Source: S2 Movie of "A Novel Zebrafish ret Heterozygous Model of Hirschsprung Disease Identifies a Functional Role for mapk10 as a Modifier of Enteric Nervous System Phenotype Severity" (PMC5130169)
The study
The authors use zebrafish carrying a truncating ret mutation (hu2846) to study how the enteric nervous system forms, as a model of Hirschsprung disease. Enteric neurons come from neural crest-derived progenitors (ENCCs) that enter the gut and colonise it along its length.

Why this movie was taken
To view ENCCs directly in a living ret hu2846/+ (heterozygous) embryo; S1 Movie is the wild-type counterpart. SAGFF234A;UAS:GFP drives GFP in ENCCs, and also in some cells outside the enteric lineage. The embryo is anaesthetised, treated with PTU to block pigment and mounted in agarose. Single panel: Z-projected confocal stacks in which colour codes depth, not different markers (bar at right, 0 µm black/blue through green and red to 86 µm pale grey), used to resolve two ENCC streams. Frame interval 374 s, 48 to 56 hpf; printed clock 00:00 to 08:24 (read as h:min). A scale bar is drawn but its length is not given.

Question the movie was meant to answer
How do GFP+ ENCCs behave in a ret heterozygous embryo over this period?

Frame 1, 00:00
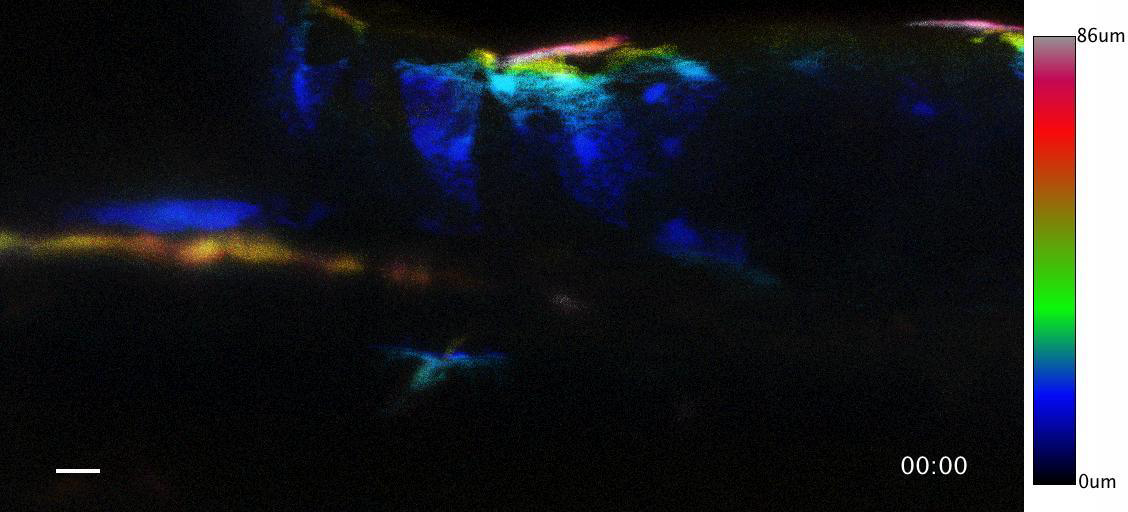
Enteric neural crest cells (ENCCs) are colonising the gut of this ret heterozygote, with two groups already strung along the gut axis at different depths. From other zebrafish work, these vagal crest-derived cells enter the gut at about 32 hpf, advance tailward in two parallel streams and reach its end at about 66 hpf (PMC9779438), so at 48 hpf they should be midway. They divide as they go, and later become the neurons that drive gut motility. Gdnf from gut mesenchyme activates Ret on ENCCs, supporting their survival, proliferation and migration. With one truncated ret allele, this embryo probably has less receptor, so the film can show whether reduced dosage alters their advance.

At 48 hpf, the deeper stream, roughly 50–60 µm into the stack, reaches farther along the gut. It is continuous behind and breaks into smaller, dimmer clusters at its front, as expected if a few leading cells extend a chain. The shallower stream, roughly 15–25 µm in, is a compact group ending sooner, with faint GFP ahead. Its lag could reflect unequal migration, or weaker reporter signal at its tip. The wedge-shaped GFP+ domains dorsally and the branched cell ventral to the streams lie outside the ENCC path and are probably non-enteric. One frame cannot establish direction or speed.

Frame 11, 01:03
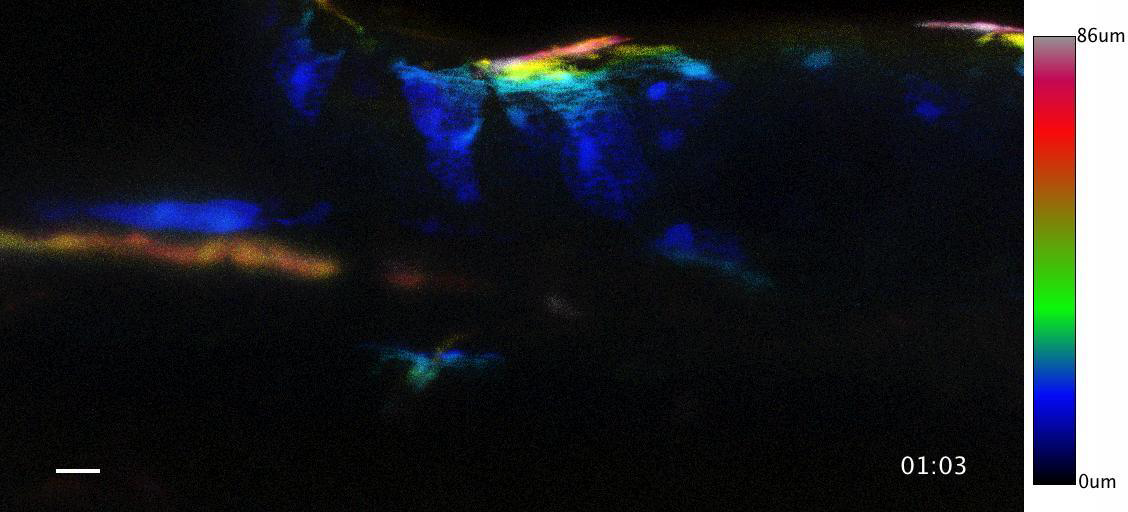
Over this first hour, the ENCCs of the deeper stream rearrange within their chain instead of pushing its front forward. The leading end of the continuous segment, a small bead on a thin neck at the start, pulls back toward the cells behind it, mostly between about 00:19 and 00:44. The neck fills in, leaving a thicker, blunter tip. The separate cluster ahead hardly moves, so the gap in front of it widens. Probably the end cell shortened its protrusion while followers closed up. In other ENCC imaging, cells pause, reverse and change neighbours within an advancing population, so this need not reflect reduced Ret dosage.

The shallower stream shows no clear net advance. The faint GFP ahead of it now resolves as a cell-like body joined by a thin process, suggesting a leading cell tethered to the group and supporting weak reporter signal at the tip. Whether either front is delayed needs more time and the wild-type comparison.

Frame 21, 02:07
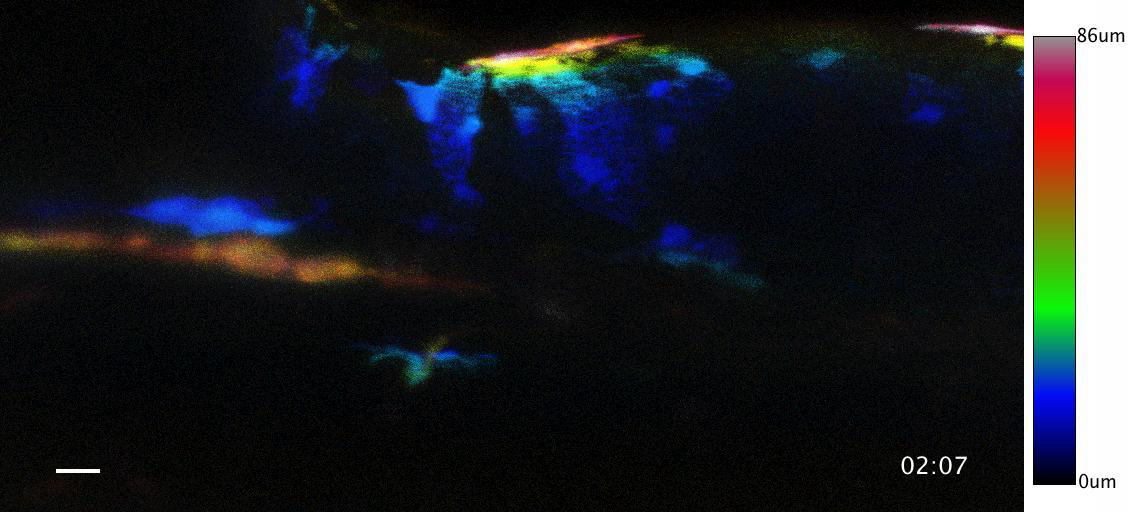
The deeper ENCC stream now closes the gap at its front, reversing the first hour's retraction. By 01:16 the blunt end cell sends out a thin process toward the separate cluster. The process lengthens and meets the cluster's signal by about 01:48, while the thicker body shifts forward by a little over half a scale bar. By 02:07 that body is a distinct bead, narrowed behind and tapering ahead. This sequence suggests process extension, attachment, then movement of the cell body, probably by actomyosin contraction. The dim cluster stays nearly in place and becomes more drawn out, so the chain probably reconnects mainly because followers catch up. A projection cannot prove membrane contact.

The shallower group also advances. From about 01:22 its front thickens into the base of the faint tether, and by 02:07 it has gained about two-thirds of a scale bar. Its rear edge shifts the same way, consistent with cell translocation rather than stretching alone. The faint leading cell hardly moves, so the group closes on it. Several scale bars ahead, at the same level of the gut, an isolated dim GFP+ patch puts out a fine process rostrally, toward the stream, from about 01:35. ENCCs with one truncated ret allele therefore remain motile, in bouts; whether they are slower than wild type remains open.

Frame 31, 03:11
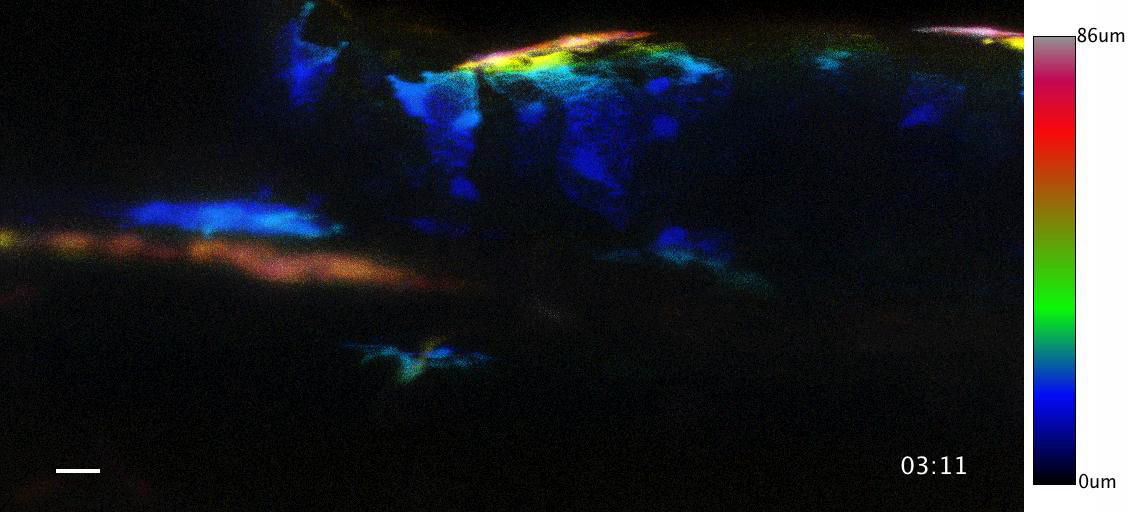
Both ENCC streams move tailward, but mostly by bringing cells up to the front. In the shallower stream, the front advances about one scale bar while its rear edge barely moves, so the group lengthens, unlike its earlier translocation. A tapered tip appears by about 02:39, extends quickest around 02:52 and ends in a small knob by 03:11, probably a front cell exploring the path with a process. The front draws level with the faint cell just dorsal to it, so that cell is probably not a leader pulling the group, as I suggested earlier.

In the deeper stream, the bead and its neck merge into a thicker, smoothly tapering front, also about one scale bar farther along. The dim tip beyond hardly moves, so followers keep consolidating the chain. Behind them the chain becomes more beaded, consistent with cells moving forward faster than they are replaced. Both Ret-heterozygous streams are therefore advancing; division is not evident.

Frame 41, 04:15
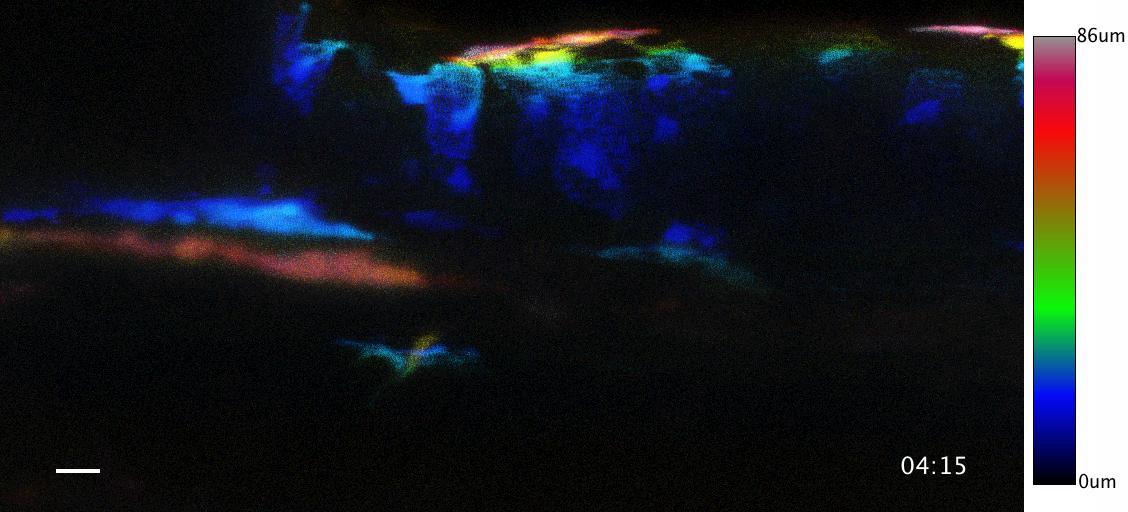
The shallower stream is now pushing its front forward while follower ENCCs fill in behind it. The knobbed tip shrinks back by about 03:30. A new process then tapers out from the front by 03:43, lengthens as a fine thread through about 04:02 and thickens by 04:15, ending roughly three-quarters of a scale bar beyond the old tip. The failed first probe supports an exploratory role. The thickening probably reflects cytoplasm, then perhaps the cell body, moving into the process.

Dim GFP+ cells extend the rear of this stream to the field edge from about 03:30, so it is becoming a chain rather than an isolated group. Incoming cells are the likeliest source, though rising GFP in cells already there could contribute.

The deeper stream gains only about half a scale bar, mostly early, as its tapered front fills into a thicker, blunter end behind the dim tip. The shallower stream is therefore narrowing its lag, and both Ret-heterozygous streams continue tailward.

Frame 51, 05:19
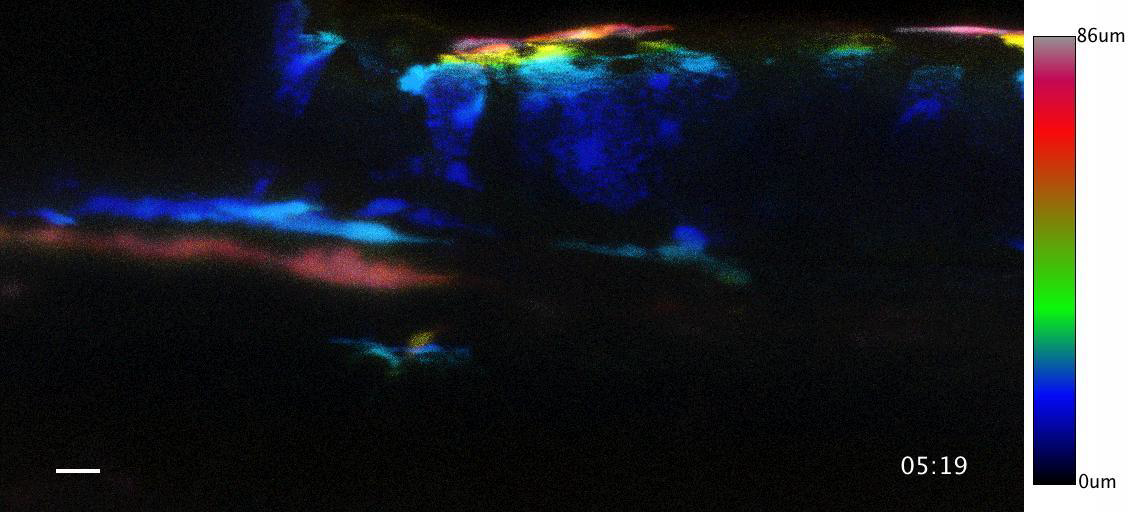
The shallower stream's front ENCC completes a probe-then-translocate cycle. By 04:34 the thickened process has become an elongated cell body on a narrower neck, supporting the earlier guess that the body was moving into it. From about 04:47 that body sends out another fine process, which by 05:19 extends about one and a half scale bars beyond the 04:15 tip, level with the deeper stream's bright front. The body itself has moved only about half a scale bar, so much of this gain is protrusion.

A second, dimmer cell emerges along the stream's dorsal edge from about 04:34, lengthens, then thickens and shifts tailward toward another faint cell ahead of it. It probably left the group on a parallel path, though entry from a shallower plane is possible. At the rear, a compact cell moves closer to the group, favouring incoming cells over rising GFP.

The deeper stream's main body hardly advances; its blunt end mainly draws out into a fine taper along the dim tip. Ret-heterozygous ENCCs thus still alternate between probing and body movement, with the two streams out of step.

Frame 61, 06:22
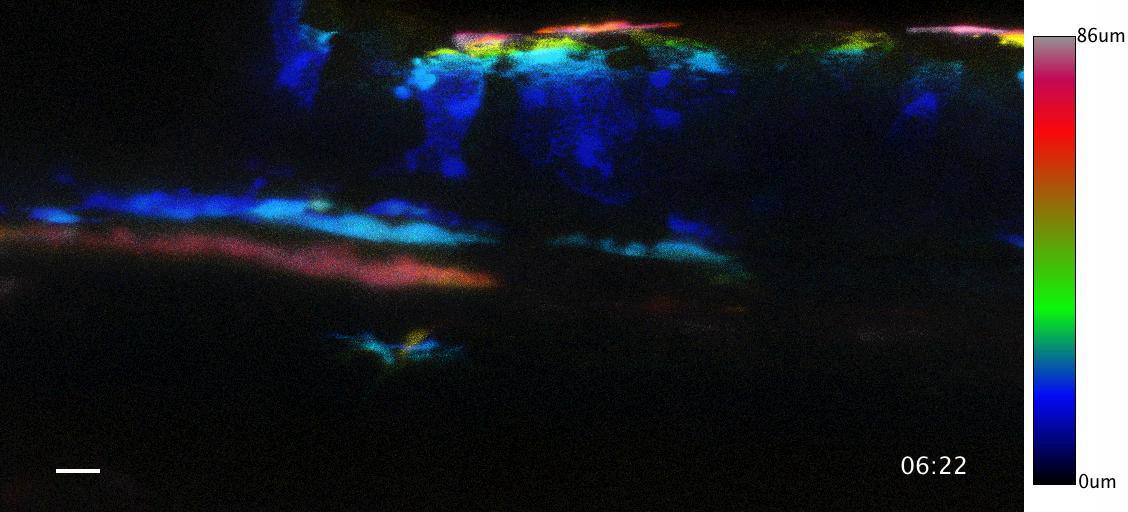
The shallower stream's leading ENCC turns its long probe into real advance. Its elongated body moves into the process from 05:31, and by 06:22 the stream's front holds two bulges. The foremost is just over one scale bar ahead of the 05:19 body, with another near that old position. A follower has probably closed in behind the leader; division is possible, but no rounding or cleavage is clear.

The deeper stream leaves its stall. Its front ENCC puts out a short process by 05:31, pauses until about 05:38, then lengthens it while the thick body follows. The bright front gains roughly one scale bar. The tip lies shallower than the body behind it, perhaps because it follows the curved gut wall.

The two continuous fronts are now nearly level, so the early lag reflected unequal timing more than a lasting inability to migrate. The dorsal parallel cells barely advance, so Ret-heterozygous neighbours do not move in lockstep. The bright follower beside them also stays put, but from about 05:57 its front end sends out a fine process that swells into a knob by 06:04–06:22. The knob's signal comes from deeper than its cell body, so this cell is probably probing inward, between the two streams, rather than tailward.

Ahead of the stream, the isolated dim GFP+ patch has drawn out into a row of small beads at similar depth, its rostral end now about one scale bar from the stream's tip.

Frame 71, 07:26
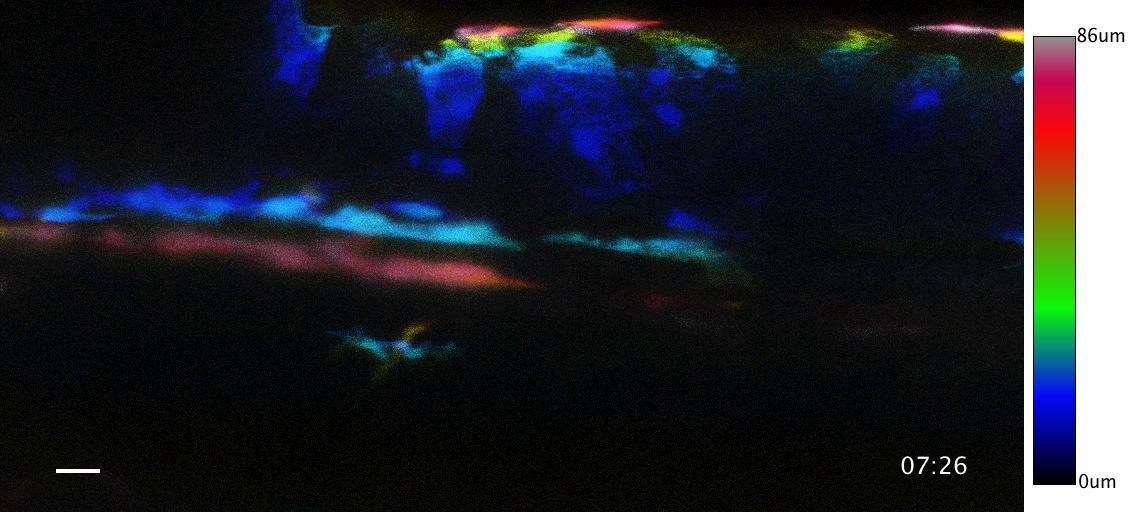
Leading ENCCs in both streams repeat the probe-then-translocate cycle, now nearly in step. In the shallower stream, the foremost cell body moves nearly one scale bar into its own process, mostly from 06:54, while the tip gains less. The follower behind it stays nearly still and the bridge between them lengthens, supporting two separate cells rather than one stretched cell. The front now lies about half a scale bar from the dimmer, beaded GFP+ group ahead at similar depth. If these are ENCCs, the chain may be about to join them, but no contact is visible.

The deeper front first fills and blunts by 06:35. A fine process then emerges and lengthens after 06:54, taking the tip about one scale bar farther, while the thick body behind it gains only about half as much. The deeper stream is therefore still mainly probing as the shallower leader translocates. Cells farther back look more separated, suggesting the chain thins as its front advances.

The dorsal parallel cell moves about half a scale bar, ending its stall. Both Ret-heterozygous streams therefore sustain advance, without clear division.

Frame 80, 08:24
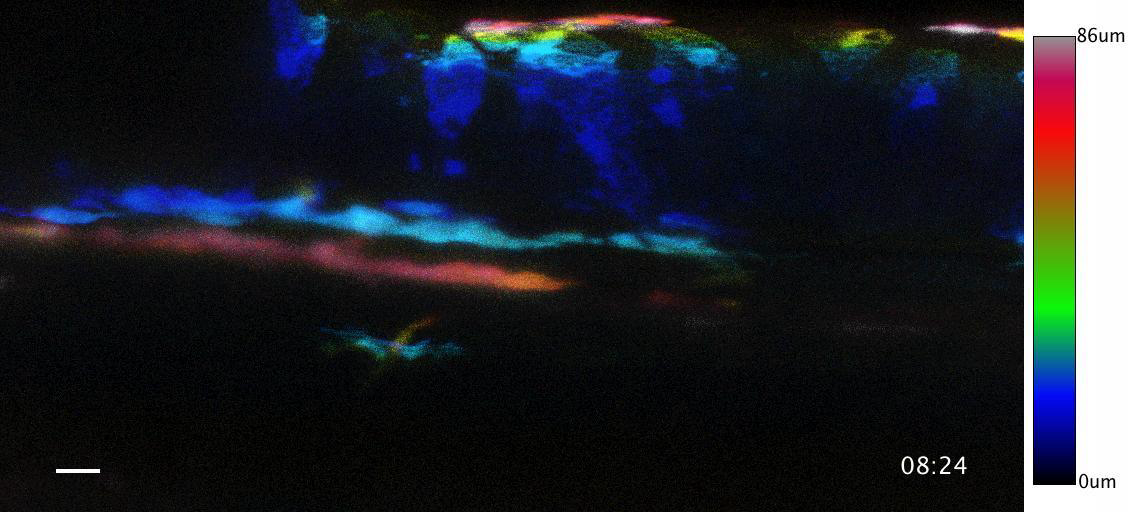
The shallower stream's leading ENCC reaches the dimmer group ahead. Its tip closes the gap by about 07:45–07:52, perhaps helped by slight rearward extension from that group. By 08:04 the junction has brightened, and by 08:24 it is a thick, continuous bridge, probably as the leader's cell body moves in. The group's main body has not moved tailward, so this again is catch-up, although a very fine thread appears at its caudal end by about 08:18. Joining the chain fits an ENCC identity but does not show it: isolated ENCCs in mouse gut make little caudal progress until they rejoin others (PMC4101823), yet a stationary non-enteric GFP+ cell lying on the path would look similar. Only if they are ENCCs was the bright front not the true migration front. Projection cannot prove adhesion.

In the deeper stream, the front process fills from 08:04 into a distinct bulge, while its tip gains nearly a scale bar. The bulge behind stays put, so the lead cell probably moved ahead of a follower; division is not clearly seen. The dim cells beyond remain nearly still.

Over eight hours, Ret-heterozygous ENCCs keep advancing tailward in two out-of-step chains through intermittent probing and body movement. Whether reduced Ret slows them requires comparison with wild type.

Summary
ENCCs colonise the gut by moving tailward in chains. In other work, Gdnf-Ret signalling supports their survival, proliferation and migration. In this ret heterozygote, two GFP+ streams occupy different depths, probably on opposite sides of the gut. At 00:00 the deeper stream leads, while the shallower one is a compact group. The deeper front first pulls back (about 00:19–00:44), then reconnects with its dim leading cluster by 01:48–02:07. The shallower group advances from about 01:22 and lengthens into a chain, with followers appearing behind it from 03:30. Its leading cell repeatedly sends out a process, then moves its body into it (03:43–06:22). The deeper front stalls around 04:15–05:19, then resumes similar cycles. The bright fronts draw nearly level by 06:22. By 08:24 the shallower chain has joined a dimmer GFP+ group ahead in projection. Over the movie, the deeper bright front gains nearly five scale bars and the shallower one nearly six before merging. No division is clearly seen.

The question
The movie answers this largely. It shows that ENCCs in this ret heterozygote migrate tailward as two chains, with probing, pauses, occasional retraction and followers closing gaps. The frames at 00:00, 02:07, 04:15, 06:22 and 08:24 show the progressive advance; 03:30–06:22 best shows the probe-then-translocate cycle. The wild-type counterpart (S1 Movie) shows the same two-chain behaviour but a faster advance. Over the same hours and with a scale bar drawn to the same size, its deeper front gains at least ten bars, reaching the field's edge, and its shallower front about eleven. By 04:15 the wild-type shallower front has gained about six bars, against two and a half here. The heterozygous fronts therefore covered about half the distance, consistent with slower colonisation when Ret is reduced. This is one embryo per genotype, the two scale bars are assumed to be the same length, and differences in stage, health or gut region are not excluded, so cause is not shown. Reduced cell number cannot be separated from slower cells. Absolute speeds need the scale-bar length. The true front is uncertain, since dim GFP+ cells lie ahead, and neither stream is seen reaching the gut's end.

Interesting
1. The dim group ahead of the shallower stream sends out a rostral process from about 01:35 and draws out into a beaded row by 06:22. Between 02:07 and 06:22 its rostral end moves about one and a half scale bars toward the stream. The ventral branched cell drifts rostrally by about half a bar meanwhile, so roughly one bar is probably active extension. In the wild-type movie, a dim cell ahead of the shallower stream likewise splits off a rostral part that meets the oncoming chain, so this is not peculiar to the heterozygote. Confidence is moderate for extension and low for ENCC identity. Phox2bb or Sox10 labelling, plus a gut-wall reference marker, would test both.

2. Sparse, dim GFP signals lie beyond the deeper bright front. They emerge from about 03:30, are clearest at 06:22 and 08:24, and stay nearly in place. They could be scattered pioneer ENCCs with weak reporter expression, or non-enteric cells or background. Confidence is low. Brighter lineage labelling and ENCC-marker staining of the same embryo would distinguish these.

3. The streams stall and advance at different times, suggesting local control of motility rather than one gut-wide signal. They may still touch: a follower in the shallower stream extends a process to greater depth from about 05:57, and a similar process spans the gap between streams in the wild-type movie. Confidence is moderate for the timing and low for the mechanism. Tracking single cells in several wild-type and heterozygous embryos, then laser-ablating one leader, would test whether each chain advances independently.

